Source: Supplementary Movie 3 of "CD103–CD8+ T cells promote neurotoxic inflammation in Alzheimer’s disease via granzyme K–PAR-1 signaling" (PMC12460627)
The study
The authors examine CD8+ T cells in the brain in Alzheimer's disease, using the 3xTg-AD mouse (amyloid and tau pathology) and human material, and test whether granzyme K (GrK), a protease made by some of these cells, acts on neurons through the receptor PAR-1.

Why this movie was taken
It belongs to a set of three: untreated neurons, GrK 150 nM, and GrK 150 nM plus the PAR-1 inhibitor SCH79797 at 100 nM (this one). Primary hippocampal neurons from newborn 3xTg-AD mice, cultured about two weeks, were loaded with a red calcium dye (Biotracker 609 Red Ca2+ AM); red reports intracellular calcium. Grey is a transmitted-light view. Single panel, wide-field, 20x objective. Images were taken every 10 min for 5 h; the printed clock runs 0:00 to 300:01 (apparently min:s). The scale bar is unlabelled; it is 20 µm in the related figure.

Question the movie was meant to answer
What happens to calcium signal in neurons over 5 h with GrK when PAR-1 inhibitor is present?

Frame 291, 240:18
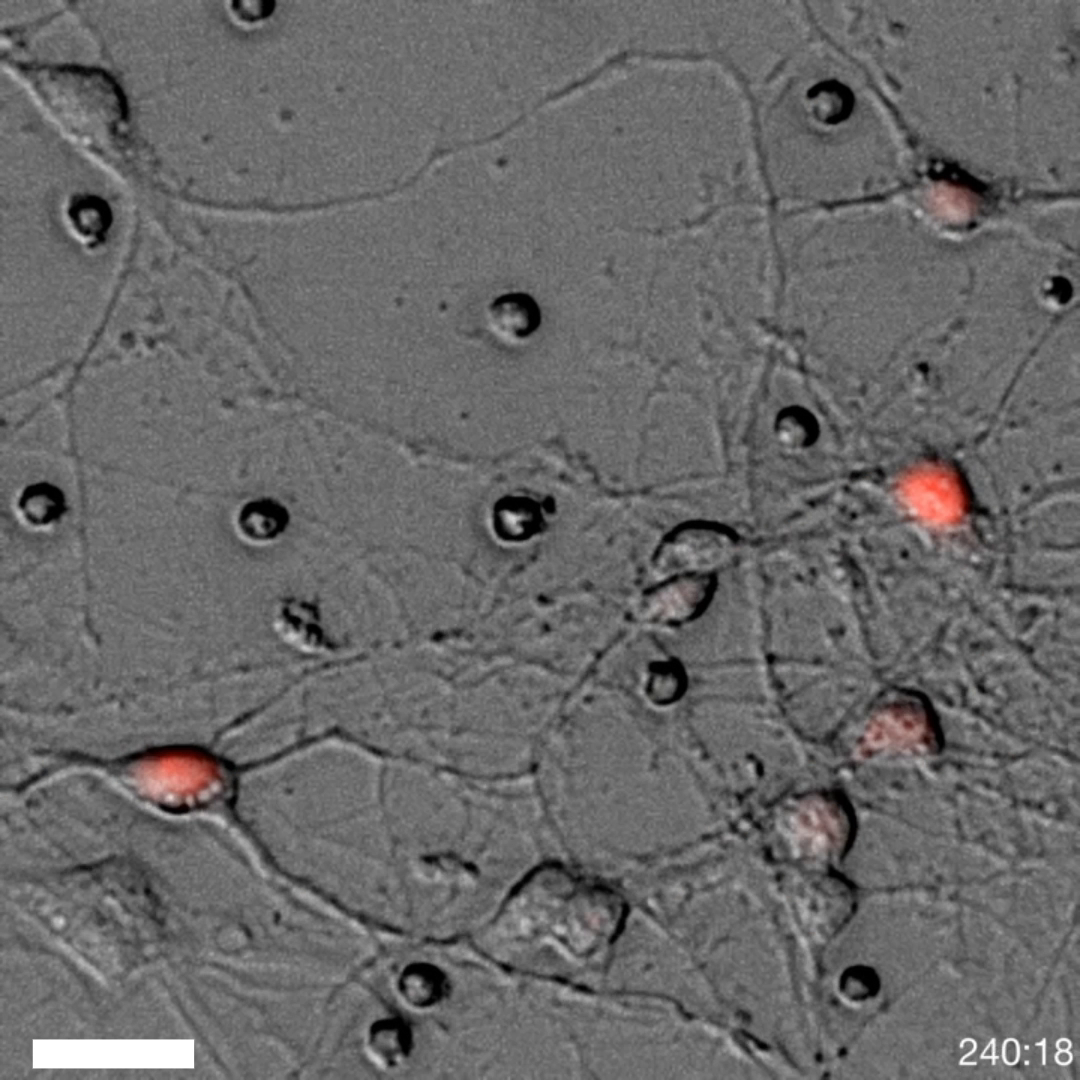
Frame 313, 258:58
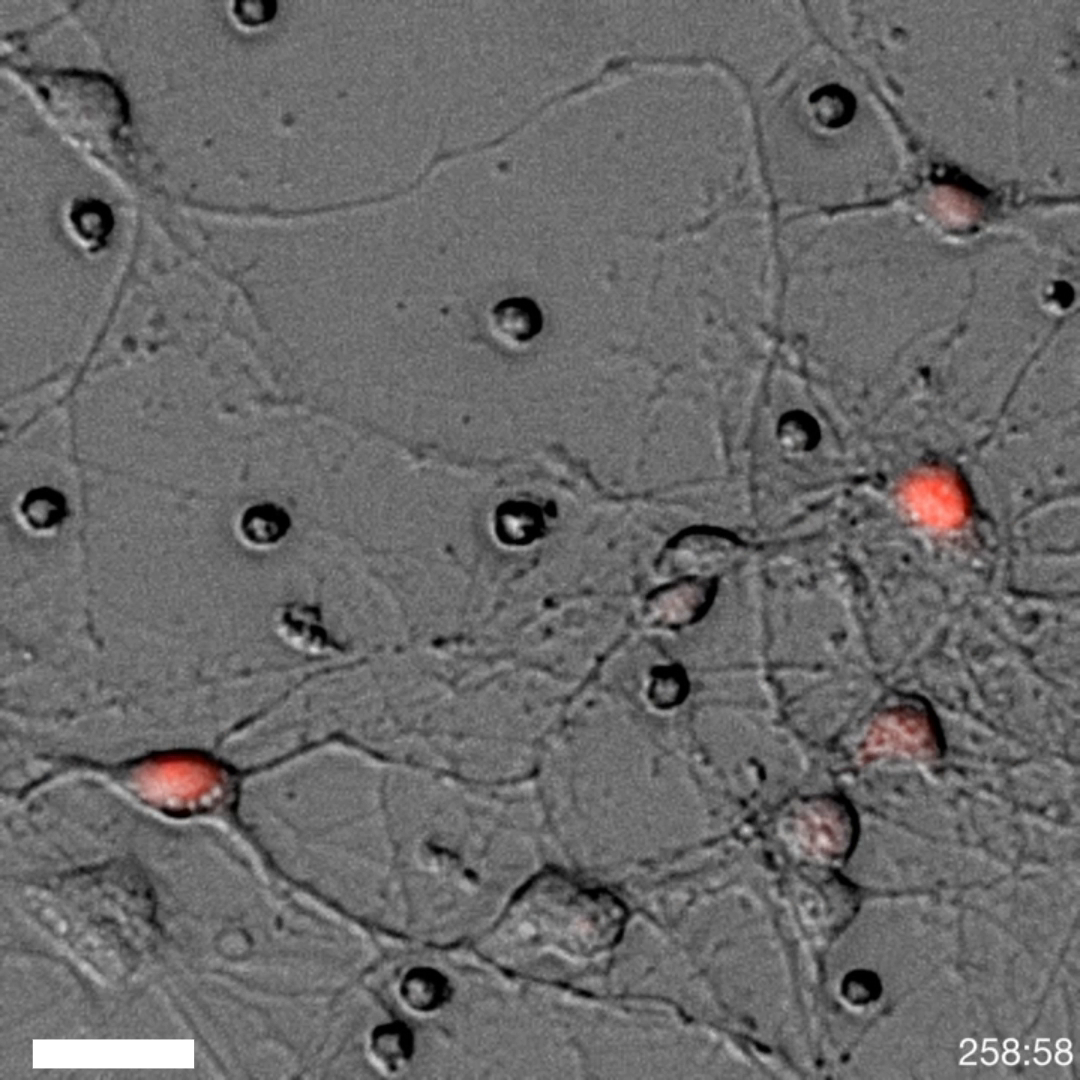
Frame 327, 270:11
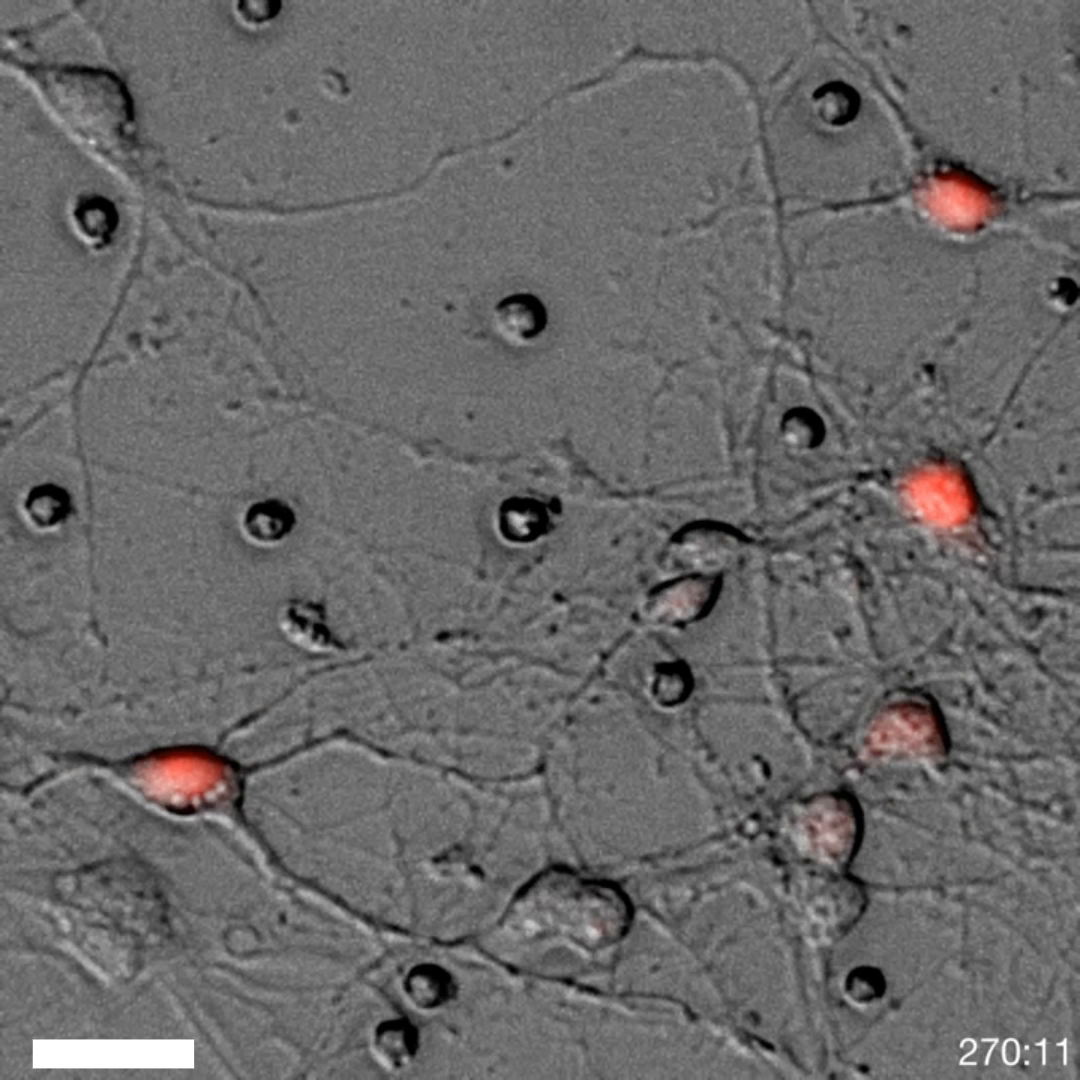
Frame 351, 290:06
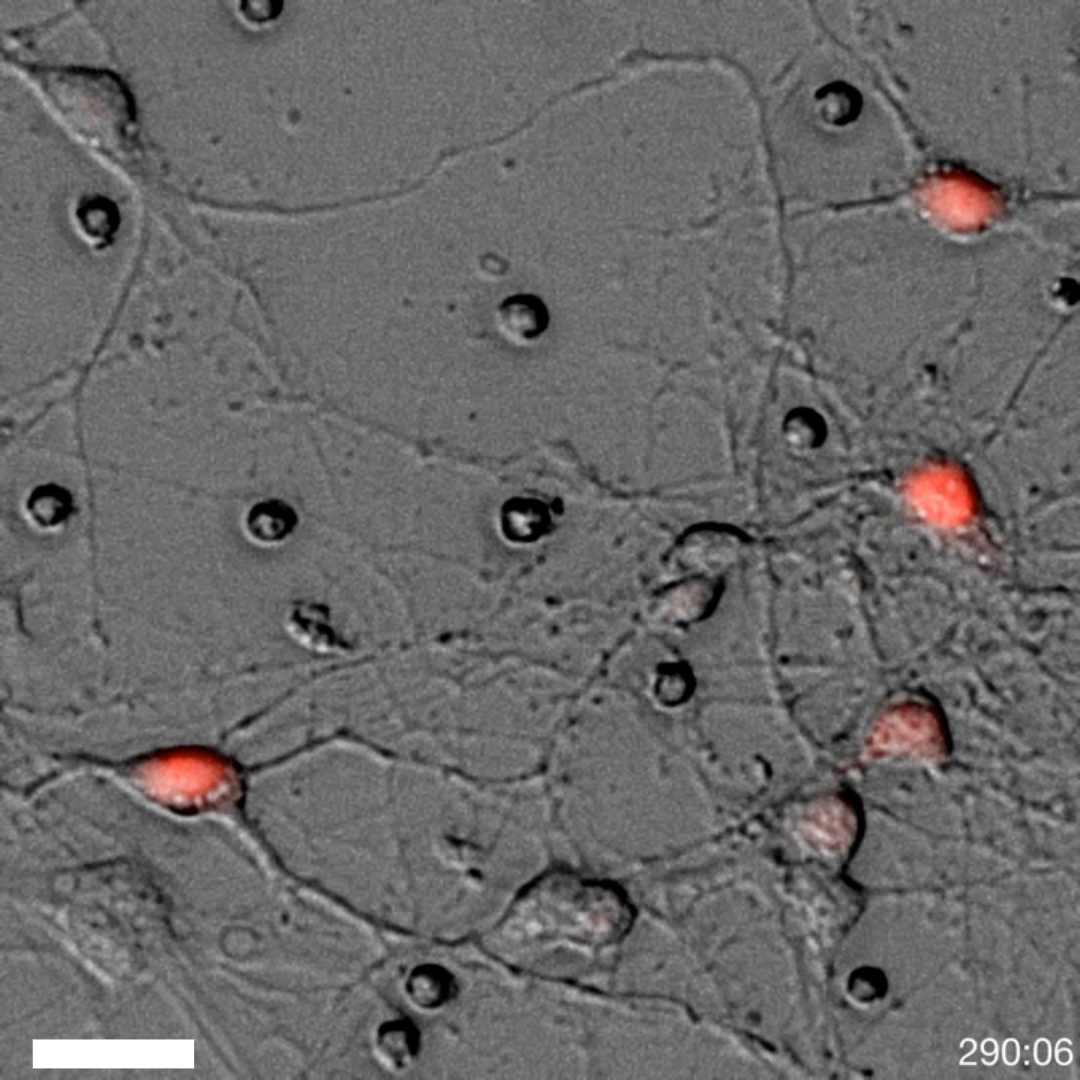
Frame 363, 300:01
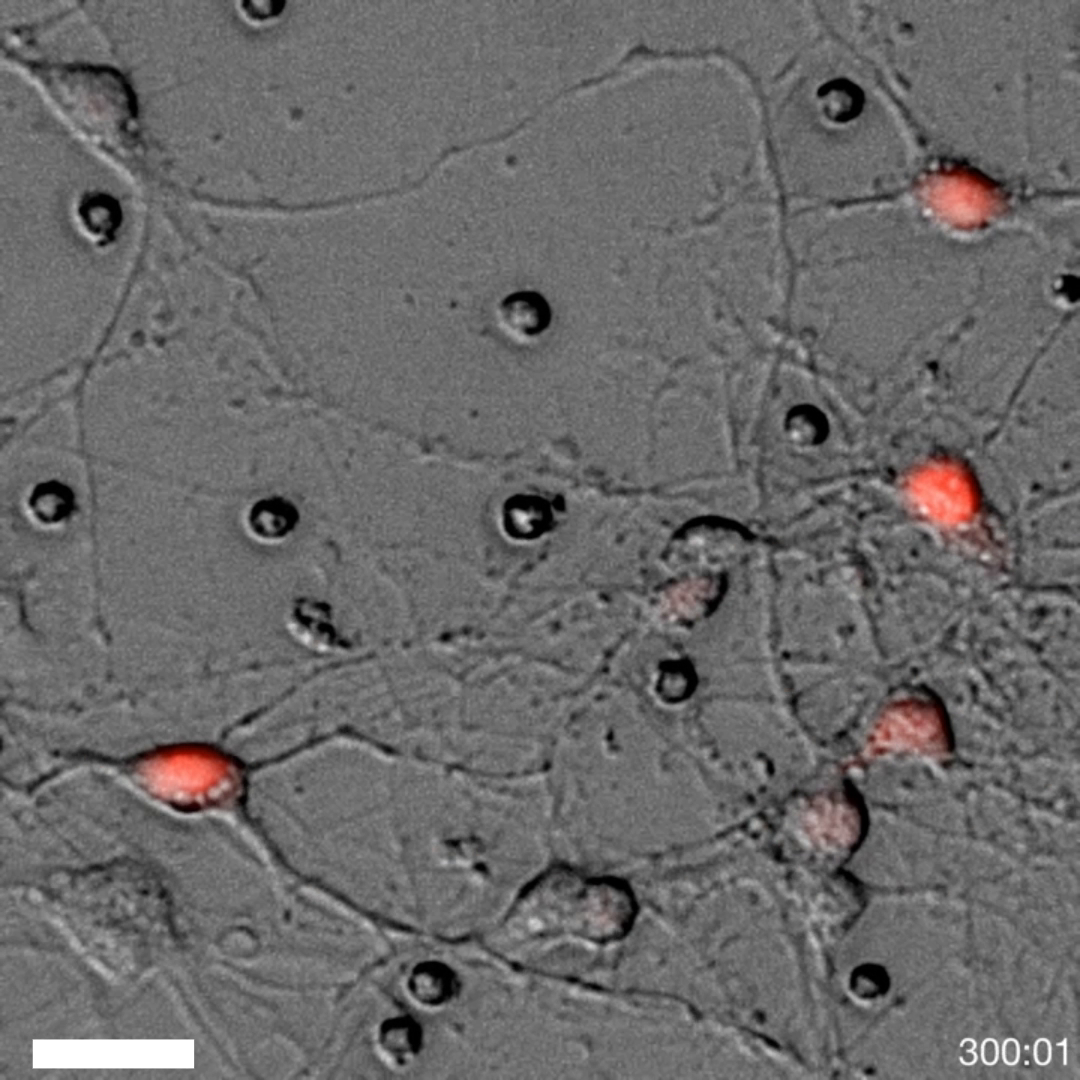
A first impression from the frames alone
One neuron surges after two hours of weak calcium loading, then partly recovers. Frames: this neuron stays faint from about 131 to 250 min, rises about sixfold over the acquisitions at 260 and 270 min, peaks at 280 min and falls by about a fifth by 300 min. The raised and spindle neurons keep creeping upward, so bleaching or focus alone does not explain the fall. Its processes stay continuous and it shows no clear blebbing. Slow dye accumulation should not produce a step followed by a decline. Inference: a threshold event such as calcium-induced ER release, a mitochondrial permeability transition or sudden entry, followed by partial clearance. Dye leaking through a failing membrane is the main alternative and would reverse the meaning of the fall.

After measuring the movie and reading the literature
One neuron's calcium dye surges, then partly falls
In a dish of neurons given granzyme K plus a PAR-1 blocker, one of five measured neurons stayed faint for two hours, then its calcium-dye signal jumped within about 30 minutes while its cell body changed appearance, and dimmed by about a fifth while its brighter neighbours kept slowly brightening.

No test that could name a mechanism is available for this movie: there is no death dye, ratiometric sensor, mitochondrial dye or blocker, and images come every 10 min.

What is seen is clear. One of five measured neurons, in a culture given granzyme K plus a PAR-1 inhibitor, is faint from about 130 min, flat from 220 to 250 min, then rises from a whole-soma mean of 11 to 28, 66 and 78, and falls to 62 by 300 min. Its largest step is half its peak, against 9-22% in the other four, which end at 96-100% of peak. Focus, lamp and background do not explain it. The size is less certain: a black level was clipped, so the central rise may be two- to fivefold and the fall 12-20%.

The first reader missed a change in the cell body. Its dark refractile edge shrinks to 0.77 of its earlier area, while 13 of 14 other dark objects stay at 0.93-1.17. The exception, a splitting cell pair, shrinks as much without a similar surge, so the change is not a marker of surging. Processes stay continuous.

The granzyme-only movie has one neuron with two surges and an 84% fall between them, before its edge is lost. That suggests a fall need not be final dye loss. Yet four of six other spots there dip by 18-43%, largely in the same period, so part of that pattern may be shared or optical. None of three control neurons falls. These numbers permit no claim about treatment, and the inhibitor is not implicated.

The best reading, inferred, is late loss of calcium control in one cell, resembling delayed calcium deregulation after glutamate (PMC9313431). There, recovery is rare and lysed cells lose indicator, so the fall is at least as likely to be dye loss as clearance. Abrupt late surge: supported. Threshold event: compatible. ER release, permeability transition, sudden entry and partial clearance: untested.

The paper measures positive area per field and shows no single-cell trace in Fig. 4 or Fig. 9. Area nearly misses the fall: -3% against -21% in signal. Fig. 4g prints this field, but its 300 min panel shows this neuron less filled than the movie does, possibly from scaling. The event is not reported, but it is one example of a known kind, of modest interest unless raw traces from all fields show that it recurs.

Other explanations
1. Calcium surge, then dye loss or dilution (no recovery): about 40% for the fall. For: it follows the soma shape change; recovery is rarely reported after deregulation. Against: gradual; no red in halo or processes, though leaked dye would be diluted below the clip.
2. Swelling, flattening or rounding changes optical path or focus of an already loaded soma: about 20% as main cause of the rise. For: edge shrinks to 0.77. Against: signal reaches 84% of its peak by 270 when most of the edge loss is still to come (1163 of an eventual 984); the splitting pair loses as much edge (0.75) without such a surge.
3. Abrupt dye uptake or de-esterification: about 15%. For: slow brightening in all three fields, control included. Against: no evident reason for one cell to jump in 20 min.
4. Global focus, lamp or display artefact: <5% for the rise in Movie 3; 13 stable objects, background and 3 of 4 neighbours do not show it.
5. Inhibitor-specific effect: not supported; the stronger case is in GrK alone, and no inhibitor-only neuron movie exists.

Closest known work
Nearest: PMC9313431 (opened, passages): delayed calcium deregulation in rat cortical neurons after glutamate. Same: delayed, stochastic single-neuron calcium collapse (about half of neurons within 2 h); lysed cells lost the indicator; recovery rare, seen in three cells, only with MG132. Different: glutamate, mitochondrial readout. Left as new: only that a similar-looking trace appears in one neuron under GrK + SCH79797 (and one under GrK alone), without proof that it is the same process.
PMC3430617 (opened, passages): granzyme B injures neurons through PAR-1; no calcium trace in passages read. PMC3128063 (opened, passages): GrK activates PAR-1 in lung fibroblasts; no neurons. PMC12460627 (source, opened): population area only. PMC6769071, PMC6394642: search abstracts only, not opened.

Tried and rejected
Global focus or lamp drift in Movie 3: rejected for the surge. Splices: transitions are on the regular 12-frame spacing. Bleaching: the other four neurons end at 96-100% of peak. Overlay faking the grey change: green unchanged under a strong red rise, tested in Movie 2. Leakage: none visible, not excluded.
Withdrawn from my first draft: that Movie 2 neighbours do not share falls (4 of 6 spots dip 18-43%), and that other dark cells are stable within a few per cent (range 0.93-1.17, and one pair 0.75). The control boxes in a check mostly missed their objects; a check replaces them. Falling small objects at Movie 2 (460,219) and Movie 1 (884,1008) were not counted, as they look like debris or clumps; the second is in the control and falls from 30 to 23.

